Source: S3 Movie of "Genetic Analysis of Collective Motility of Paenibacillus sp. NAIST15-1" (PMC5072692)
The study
The authors isolated this spore-forming, Gram-positive bacterium from weed roots and the associated soil. They examine how it behaves on media of different agar concentrations, and use gene disruption to ask which genes matter for that behaviour.

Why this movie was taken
It is part of the basic description of the strain on hard agar. One microliter of cell suspension (no mutant is named; taken to be the wild type) was spotted onto 2×YT/1.5% agar in a 35 mm dish and kept at 37°C under a zoom stereo microscope with a digital camera. There is no fluorescent marker; the view is of the agar surface at low magnification, in a single panel. Images were taken every 1 min for about 16 h after inoculation; the printed clock runs from 2013-08-08 12:24:31 to 2013-08-09 04:21:31. Stated playback is ×1,440; the file contains many repeated frames. Scale bar 2 mm. The position of the inoculation spot is not labelled.

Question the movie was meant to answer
How do colonies form on 1.5% agar after spotting, and how do their number, position, shape and behaviour change, if at all, over time?

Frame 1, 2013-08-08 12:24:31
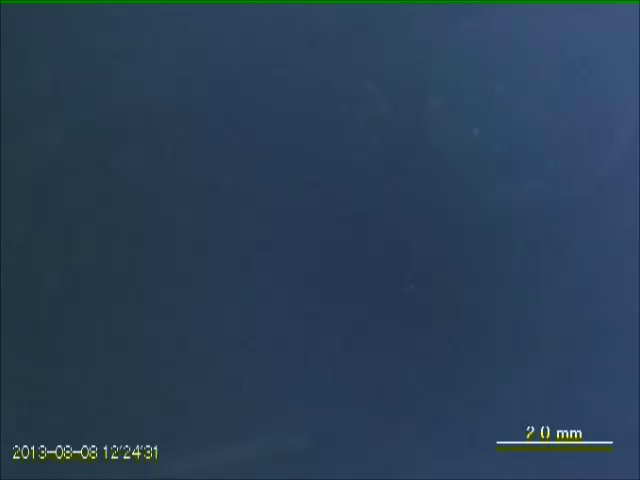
Single Paenibacillus cells have just been placed on hard, nutrient-rich agar and have not yet built a visible colony. These are Gram-positive rods that divide along the surface and can form spores when nutrients run out. Relatives swim and swarm with flagella all around the cell, which need a thin liquid film to turn in. Agar at 1.5% holds its water tightly, so most swarming bacteria are pinned there and grow as a stationary mound that widens only by division at its edge. Some Paenibacillus, such as P. vortex and P. alvei, escape this limit: they secrete wetting agents and move as dense groups of aligned cells that can rotate or wander. The experiment asks which way this strain behaves at 37°C over 16 hours.

For now the agar is almost featureless. Contrast comes only from light scattered by thick cell masses, so dispersed cells are invisible at this magnification. A faint rounded outline, roughly 3.5 mm across, is probably the footprint of the 1 µl drop, though it is unlabelled. The few tiny specks are present too early to be grown colonies; they may be particles or cell clumps. The cells are probably adapting and beginning to divide, which this frame cannot show.

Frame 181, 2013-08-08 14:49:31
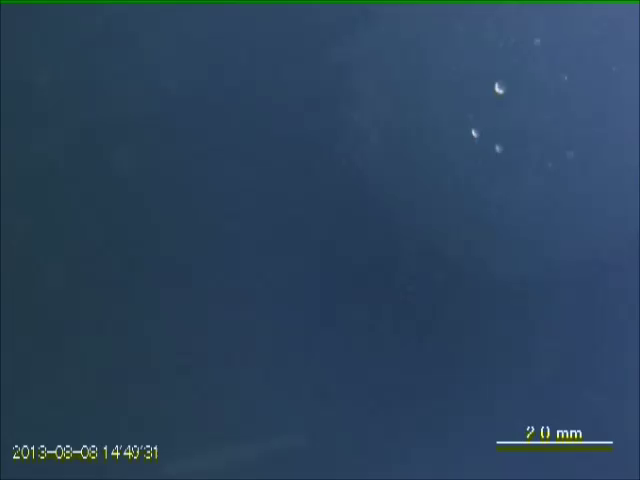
The bacteria have begun piling into dense microcolonies inside the drop footprint, while a thin layer spreads outward from it. The largest cluster is already distinct by about 12:56, reaches roughly 0.2 mm, and holds that size and place. It changes little until about 14:10, then brightens steeply up to 14:40, so its cells are probably stacking into a dome; a crescent of reflected light supports this. Two neighbours follow more slowly.

Faint specks lay at all three sites in the first frame, so the domes probably grew from clumps of cells in the drop. That also explains how they formed so early: a single founder could probably not divide enough in half an hour.

The layer inside the footprint thickens from about 13:10 while its edge holds, which suggests dividing cells rather than fluid alone. After about 13:40 the edge advances, roughly 1 mm by 14:49, still as a bounded front. That is fast for edge growth by division and suggests swarming cells, a secreted wetting film, or both; the haze cannot separate them. No cluster has yet travelled.

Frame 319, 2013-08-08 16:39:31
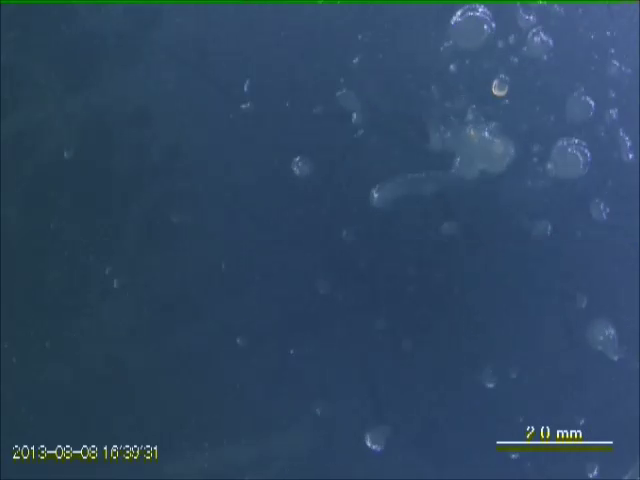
The bacteria are breaking out of the spreading layer as motile groups, so this strain escapes the pinning expected on 1.5% agar. From about 14:57 small groups appear ahead of the layer's edge, some at the end of faint trails, and by 15:25 one lies more than 5 mm beyond the footprint, too far for expansion by division.

The groups behave in two ways. Elongated or comma-shaped groups travel: one loops round the inoculated area at roughly 3 µm/s and joins a disc by 16:20, and another heads outward, turns back and returns. Rounded discs, some 0.7-0.8 mm wide, instead hold position and enlarge. Their curved, layered rims suggest aligned cells circling in place, as in P. vortex. Flagella working in a shared liquid layer probably drive both modes.

By 16:29 the returning group and a raft from outside the field have met over two of the original domes and fused into one lobed mass. From about 16:38 that mass sends out a growing tail, over 1 mm long, so merged cells can leave again within minutes. The largest dome stays in place, about 0.3 mm wide, so it may hold poorly motile cells.

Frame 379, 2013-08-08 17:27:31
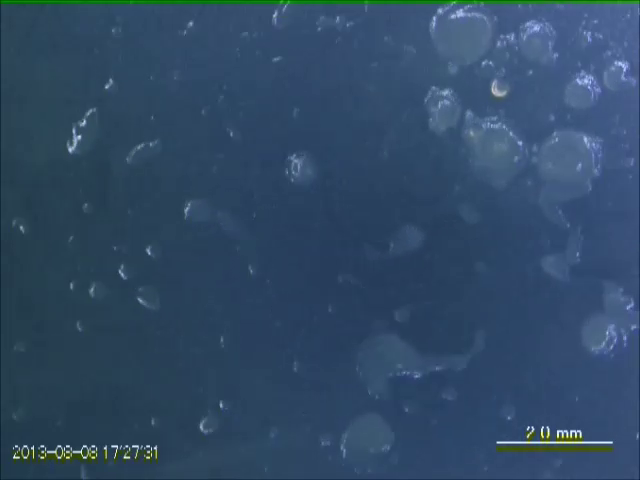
The motile groups are exchanging cells over millimetres, and wandering streams curl into discs or loops. The tail of the lobed mass is an outgoing stream: its tip moves about 2 mm in 8 minutes (roughly 4 µm/s), and the stream then splits in two. Division cannot give this speed, whereas flagellar swarming can. The mass left behind rounds into a disc centred on one of the original domes, so a buried microcolony may anchor a vortex.

The leading piece reaches a small disc by 17:03 and fuses with it, as the disc enlarges and shows a spiral. The follower curls into a hook by 17:11 and a hollow ring by 17:13. A stream that meets its own tail can therefore close into a loop, but only briefly here: the ring breaks open by 17:24, and by 17:27 its cells form a comma-shaped mass with a tail pointing outward.

One older disc widens from about 0.7 to 1.1 mm, mostly after an elongated group reaches it, so discs grow partly by capture. Small groups now populate the formerly sparse far side, while the largest dome remains unchanged.

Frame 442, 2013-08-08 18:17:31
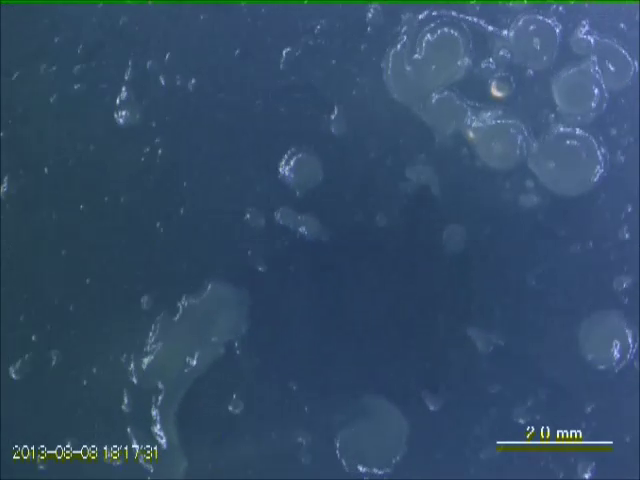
The opened ring has become a travelling raft, so circling is a reversible state. The tailed mass left its site by 17:35, swept past the neighbouring groups and turned back, tracing a broad counterclockwise arc. Its tip advanced about 1.8 mm between 17:45 and 17:53, roughly 4 µm/s, while discs nearby stayed put; passive flow of the whole wet film would have carried them too. Flagella pushing aligned, cohesive cells are the likelier cause, with the curve perhaps reflecting a built-in turning bias. A strand reaching out from a nearby disc joined it by 17:42, and a second stream ahead of the tip had merged with it by 18:17, so rafts recruit cells as they go.

The discs are turning in place. Ridges circle clockwise around the isolated disc near the scale bar's side, completing whole turns, and counterclockwise around a disc beside the largest dome, about one turn in 26 minutes. That is roughly 2.6 µm/s at the rim, close to raft speed, so one motor could serve both states.

Around the largest dome, neighbouring discs touch and share spiralling rims, and a narrow rim of cells now rings the dome itself.

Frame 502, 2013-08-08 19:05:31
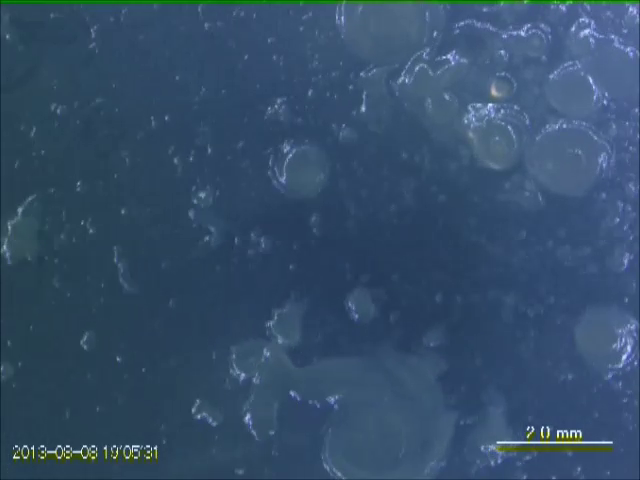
A travelling raft has been captured by a stationary vortex, so vortices can take up whole swarms. The raft swept along the edge of the field, and its front reached the isolated disc by 18:38; its trailing side followed at near 4 µm/s. By 18:49 it wrapped the disc, and by 19:05 it formed spiral layers around a body about 2.3 mm wide, versus 1.2 mm before. The incoming cells wind clockwise, the same way the disc was already turning, so circling cells probably draw aligned newcomers along with them. The isolated central disc turns the opposite way, about once in 20 minutes.

Beside the largest dome a large disc thins into ragged patches while a new disc, about 1.7 mm wide, grows next to it. Transfer is likely, but cells could also enter from outside the field.

A small group swerved counterclockwise and then clockwise before meeting the raft's tail. This weakens my suggestion of a built-in turning bias for travelling groups; collisions or film shape may steer them instead. The largest dome stays in place, but by 19:05 its bright highlight is fading inside its rim of cells.

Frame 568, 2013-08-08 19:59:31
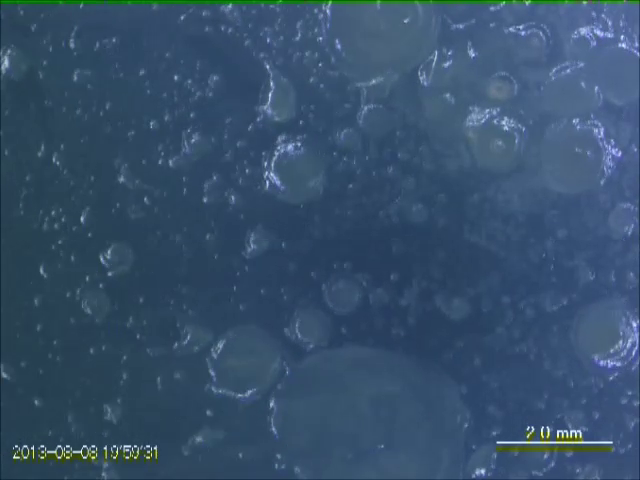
The largest vortex has finished winding in the captured raft, and its pattern has relaxed into a broad, nearly even disc that still turns clockwise. At 19:15 a narrow arm still ran into it; by 19:24 the arm was gone and the disc was about 2.8 mm wide, against 2.3 mm before. It then kept widening smoothly to about 3.4 mm with no further raft visibly joining, so division, capture of small groups and spreading of the cell layer probably now contribute. Part of it lies outside the field.

The raft was not taken up whole: cells at its trailing end rounded into a separate disc, now about 1.2 mm wide, which turns counterclockwise. Nearby, an open C-shaped group closed into a disc.

The vortex centred on a buried microcolony within the inoculated area is the first to stop turning, at about 19:15. The largest dome beside it loses its bright highlight by 19:36, so its steep surface is probably flattening or being covered.

A comma-shaped raft, apparently the same one since 19:24, crossed the sparse side on a clockwise path, slowing from roughly 3 to 1 µm/s as it neared the isolated disc; crowding or a thinner film could explain the slowing.

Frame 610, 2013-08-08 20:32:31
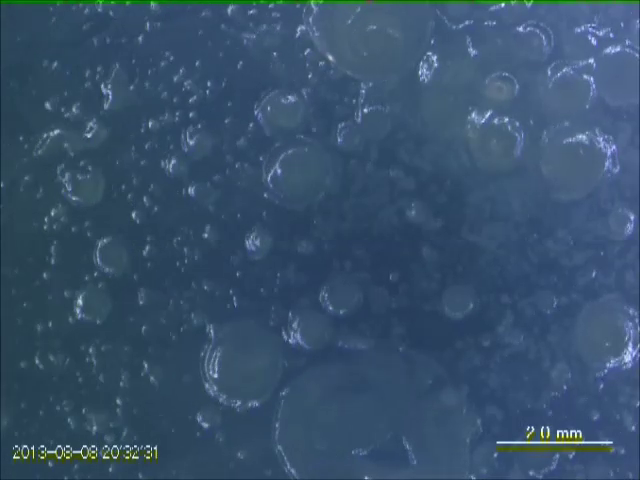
The largest vortex is opening at its core, so the even disc I described was only a passing state. A bright-edged notch appeared inside it by about 20:05, became a dark gap by 20:15 and is still there at 20:32, about 1 mm across, while the disc stays about 3.4 mm wide. The gap looks as dark as bare agar, so its cell layer has probably thinned or cleared. Aligned rods may be unable to turn tightly enough to hold the centre, or cells may have shifted outward. The disc as a whole still turns clockwise, now only about 3-4° per minute; the smaller disc beside it turns counterclockwise at about 15°, so cells on the facing rims run the same way.

Elsewhere, travelling groups keep settling into discs. The comma-shaped raft folded up its tail by about 20:09 and rounded beside its neighbour by 20:15 without being swallowed, so contact range alone does not ensure capture. On the sparse side, a mass near the edge of the field at 20:15 apparently moved inward and became a disc about 0.8 mm wide; a second, elongated group follows it. The largest dome is now a dim spot inside a ring of cells about 0.6 mm wide.

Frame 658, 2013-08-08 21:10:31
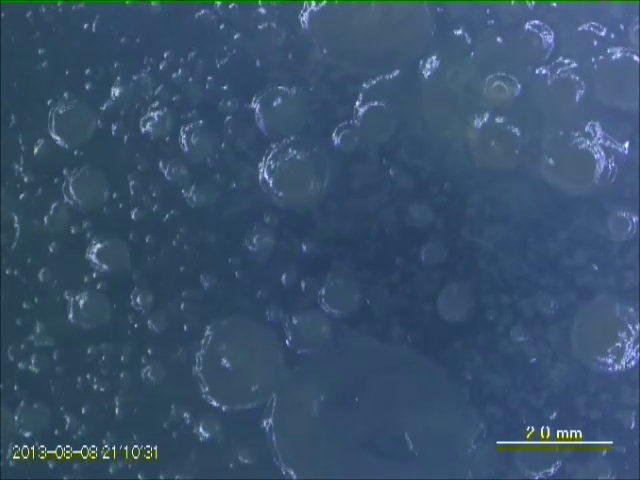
The dense groups are settling into turning discs, and the largest vortex has healed its core. Its dark gap stayed about 0.9 mm wide until 20:48, then faded from about 20:51 to a speck by 21:04, so it closed within some fifteen minutes. Cells probably flowed back in, since division alone would be slow to fill it. The opening was therefore transient, which weakens my suggestion that rods there cannot turn tightly enough to hold a centre. The vortex now touches its counter-rotating neighbour without visibly fusing.

On the sparse side, the trailing elongated group rounded by 20:51 into a disc about 0.8 mm wide, next to the disc it had followed, again without being swallowed. A smaller group travelled about 0.8 mm by 20:44, at roughly 1 µm/s, then stopped and rounded. No long-range raft is obvious now. Crowding or a thinner liquid film could favour circling over travel, but neither is measured.

Near the original drop, another vortex stops turning at about 20:40, while those farther out keep going. A new small disc also appeared between the larger ones, probably assembled from nearby cells.

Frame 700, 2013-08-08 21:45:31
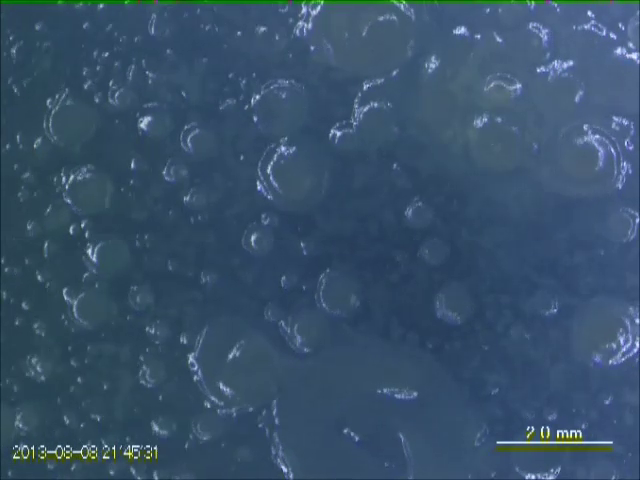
The swarm is now circling in place rather than travelling, and the circling can be followed directly. On the sparse side, discs about 0.8 mm wide keep their positions while uneven ridges run counterclockwise around them at roughly 15-22° per minute, about 2 µm/s at the rim. A full turn takes some 16-24 minutes. Nearly all discs whose ridges can be tracked turn this way; the largest vortex turns clockwise. P. vortex shows a similar mixture, with most vortices sharing one handedness (PMC2268691). Such a shared bias probably comes from the cells themselves, for instance from how their flagella push against the surface.

Many of the tiny groups between the discs have gone, so the population is becoming less scattered. The discs probably captured some; cells could also have dispersed into the thin background layer.

Inside the largest vortex, a curved ridge appears at about 21:20 and drifts clockwise by roughly 1 mm by 21:45, while a small dark notch persists, so its healed core was not a stable end state. Its boundary with the neighbour is less clear, though both outlines persist. At the field's edge, a broad mass has become a rounder, spiral-rimmed disc.

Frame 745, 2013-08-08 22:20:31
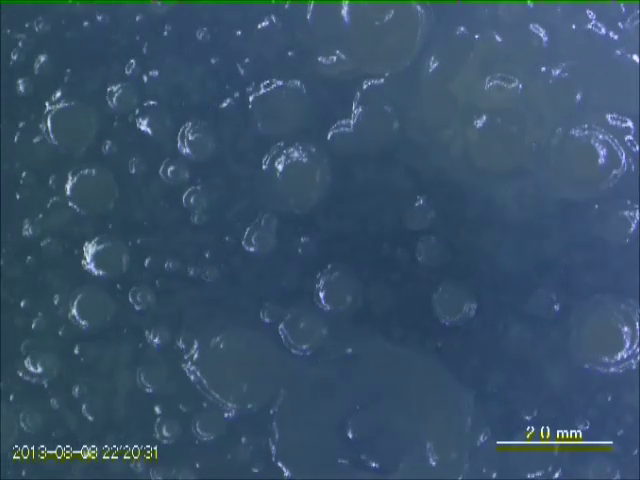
The swarm is still circling, but vortices nearer the inoculation site are coming to rest. A disc beside the original drop stops turning at about 22:00, and the isolated central disc at about 22:15: its ridges, which circled once in 20 minutes at 18:30, slow to about 4° per minute and then freeze. Discs on the far sparse side still turn at roughly 16° per minute. The oldest part of the swarm thus quietens first, as expected if crowding, nutrient use or thickening there limits motility; none is measured.

Inside the largest vortex, the ridge moved clockwise by about 1.2 mm, at roughly 0.6 µm/s, and it too is nearly still by 22:20. The neighbouring disc remains joined along one side without losing its outline, so their cells may mix only slowly.

Consolidation is mainly local, between the smallest groups. A small disc of about 0.5 mm joined its tiny neighbour, forming one pear-shaped body by 22:03 that has not rounded by 22:20. Elsewhere on the sparse side, specks are replaced by small rounded discs, which probably gather cells from the thin background layer as well as from each other.

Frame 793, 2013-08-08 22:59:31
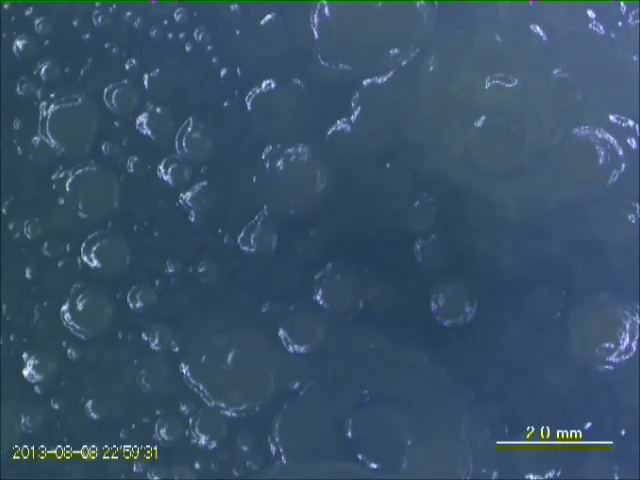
The arrest of circling is spreading outward across the swarm. Two more discs, about 4 mm from the original drop, stop turning between about 22:30 and 22:50, while discs on the far sparse side still carry ridges around at roughly 7-14° per minute, less than before. None changes position or clearly widens. Their rims alternate between smooth arcs and rough patches as successive ridges come round, each disc in its own phase, so no shared signal or change in lighting sets the pace.

Around the outer sparse side, more specks and short groups give way to small rounded discs. The pear-shaped fusion product still has not rounded, so merged cells may reorganise slowly.

Inside the largest vortex, the dark notch has given way to a rounded inner boundary about 1.1 mm across, which holds still rather than circling. Its neighbour regains a complete rounded outline, which weakens my suggestion that the two were joining, and still turns slowly. Several central discs now stand out less from their surroundings; their cells may be spreading, or the layer between them thickening, although fogging could also lower contrast.

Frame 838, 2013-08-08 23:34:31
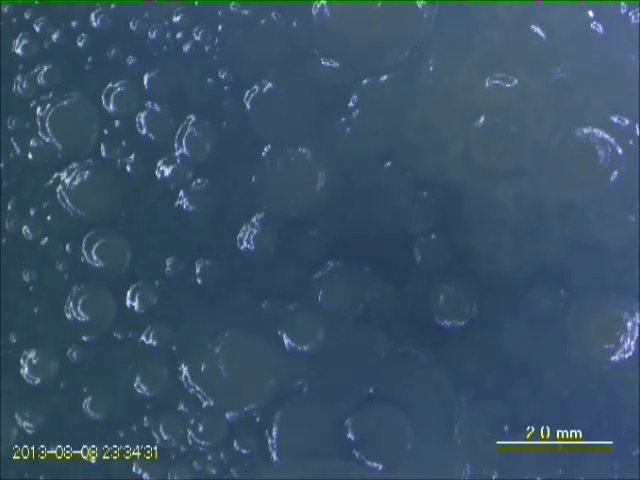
The outer vortices are slowing, and several now stop. The disc beside the largest vortex comes to rest at about 23:10, and two of the sparse-side discs, about 0.8 mm wide, at about 23:30. Another still turns counterclockwise but only at about 7° per minute, less than 1 µm/s at its rim, half its rate half an hour earlier.

The smallest tracked disc, about 0.6 mm wide and farthest from the drop, shows the slowing most plainly. Its rim cycles between a clean double crescent and a rough, broken patch: the clean pattern returned about every 10 minutes at first, then after 13. Its apparent break-up and re-forming are therefore phases of one repeating cycle, probably a ridge passing round a turning disc. Individual cells may move faster than the ridges. Lengthening cycles point to a gradual loss of drive or rising drag rather than a sudden switch.

The central discs keep fading and one large rim is now broken, while sparse-side discs stay sharp. General fogging is therefore less likely; cells may be levelling into a thicker layer. The inner zone of the largest vortex persists unchanged.

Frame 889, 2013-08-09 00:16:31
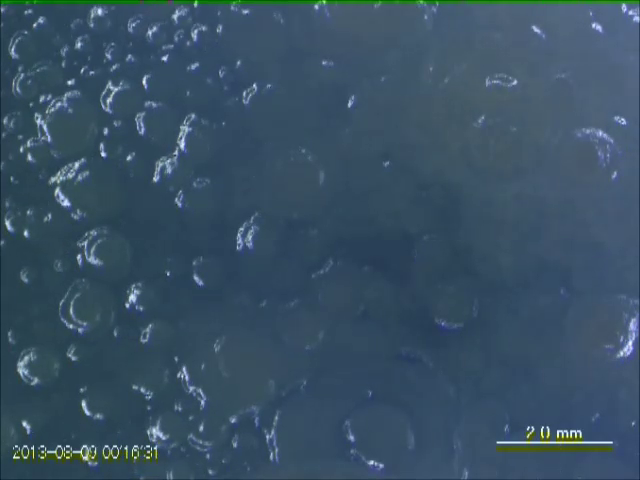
The last vortices stop turning, although none has moved or dispersed. The remaining sparse-side discs, the farthest from the original drop, slow to a few degrees per minute and freeze at about 23:55 to 00:00. Their rims are then left as fixed nested arcs, each holding whatever pattern its ridges had on stopping. The arrest has thus crossed the field from the inoculated area, where turning ended at about 19:15, to its far side in nearly five hours. Neighbours stopped at similar times, so a local condition that changes with the age of the swarm is a likelier cause than a field-wide change. Crowding, drying or nutrient depletion could each reduce motility, but none is measured, and single cells could still move within the layer unseen.

Levelling continues among the central discs. One lost its bright lower rim with no raft leaving it, so its cells probably spread into the surrounding layer, and small discs beside this zone are also fading. On the sparse side, a disc and its rough neighbour now share a nearly continuous rim, perhaps early joining. The inner zone of the largest vortex persists.

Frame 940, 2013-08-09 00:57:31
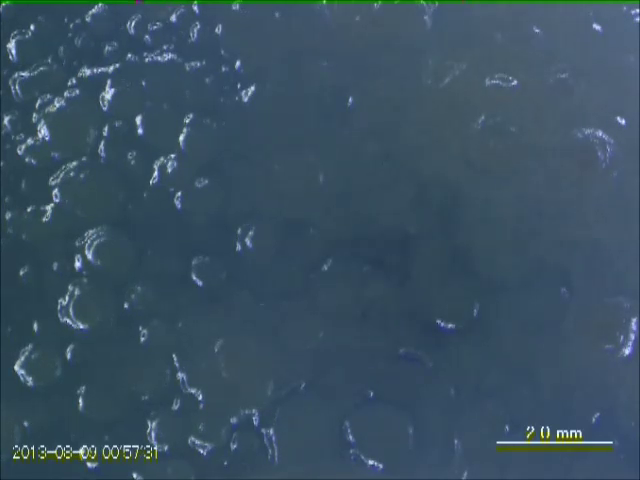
The bacteria on the sparse side are now joining into a shared layer, so the levelling that began among the central discs has spread outward. Several small, separate discs lost their rounded outlines between 00:29 and 00:37, and a broken ridge about 2 mm long replaced them, then barely changed through 00:57. No raft arrived, so the neighbouring groups and their wet films probably merged where they were. Division and thickening of the cells between them may have closed the gaps first, while a rapid joining of liquid edges could explain the sudden step.

Tiny groups nearby also disappear, and a small rough clump fades more gradually, probably absorbed into the surrounding layer. One faint central disc is nearly lost by 00:37, and the outer rim of the largest vortex weakens while its inner zone persists. Medium vortices keep their positions and nested rims, and no ridge moves around them any longer, so circling has stopped; merging now proceeds without it.

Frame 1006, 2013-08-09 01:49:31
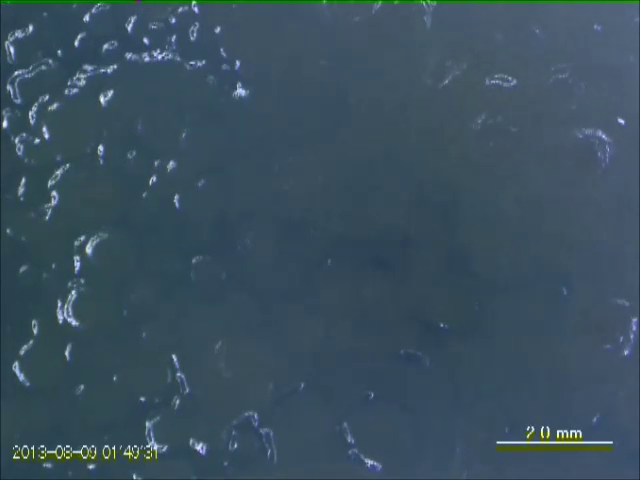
The bacteria continue to level into a shared layer, now gradually and without visible travel. On the sparse side, two elongated groups dim in place from about 01:13 and are nearly gone by 01:49. A broken-rimmed disc fades over the same period, and the rim of another thins to a faint arc. The highlights mark steep slopes on the cell mass, so their loss probably means flattening rather than cell death or departure. Nearby rims stay sharp, which argues against fogging alone.

The slow fading favours division filling the gaps between groups, or gentle spreading of cells and fluid. The rapid joining of liquid edges that I proposed for the earlier sudden step fits less well here.

The medium vortices hold position, but their rims shorten and one loses most of its circular outline, so they too may be flattening. Their nested arcs no longer shift around the rim, so circling has not resumed. The long sparse-side ridge persists beside a smoother area, perhaps as the edge of merged layers.

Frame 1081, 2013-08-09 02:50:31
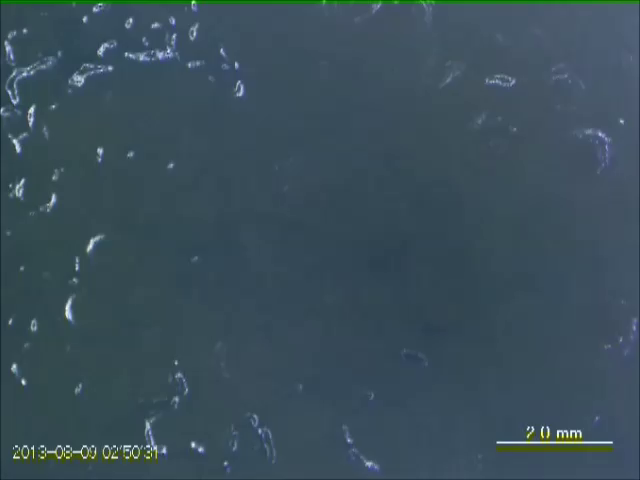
The bacteria keep merging into one continuous layer, by slow changes in place rather than travel. On the sparse side, small bright features shrink and vanish one after another: one is nearly gone by 02:19, its neighbour by 02:50, while others nearby persist. No raft passes, so gradual local filling by division, or gentle spreading of cells and fluid, remains the best explanation.

Many remaining outlines are narrow, closed, curved or three-pronged, and they shrink without moving. Some may therefore be gaps left between merging discs rather than raised groups, so my earlier account of elongated groups flattening may really describe gaps closing. Height is not measured, so both readings stand.

One medium vortex loses its outer arc between about 02:09 and 02:40, leaving a single crescent. The crescents hold position and no longer rearrange visibly, consistent with little circling, although smooth flow in the layer could go unseen. The cause of quieting is unknown; nutrient depletion, drying or crowding could each contribute.

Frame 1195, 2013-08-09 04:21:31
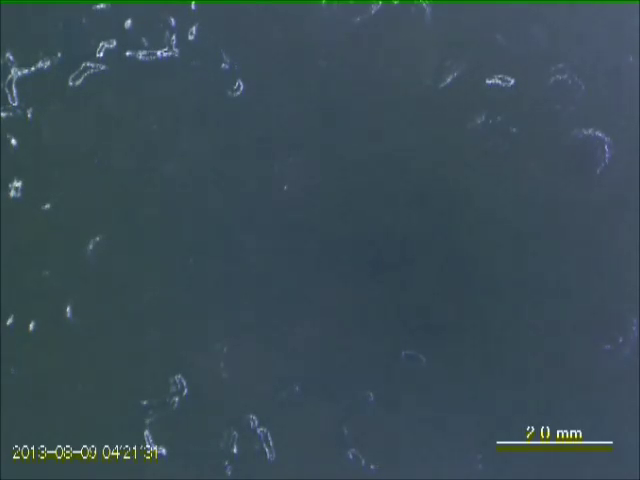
The bacteria end the 16 hours still levelling into a nearly continuous, quiet layer, with no raft or newly formed vortex visible. On the sparse side, three small neighbouring features shrink in place and vanish in turn: the smallest is nearly gone by 03:34, the next by about 03:54 and the largest by about 04:10. A three-pronged outline contracts to a spot by 03:34. Such shrinkage favours closing gaps between merged discs over flattening groups, though height remains unknown. Division at the gap edges, gentle spreading or liquid drawn into narrow spaces could close them.

A crescent left by a medium vortex shortens from roughly 0.5 to 0.2 mm and another dims, so old rims are levelling too. Larger closed outlines, and several rims on the opposite side, barely change, which argues against general fogging. Travel and circling were therefore probably a temporary phase before the population filled the surface. Nutrient depletion or drying might contribute; sporulation would be invisible here.

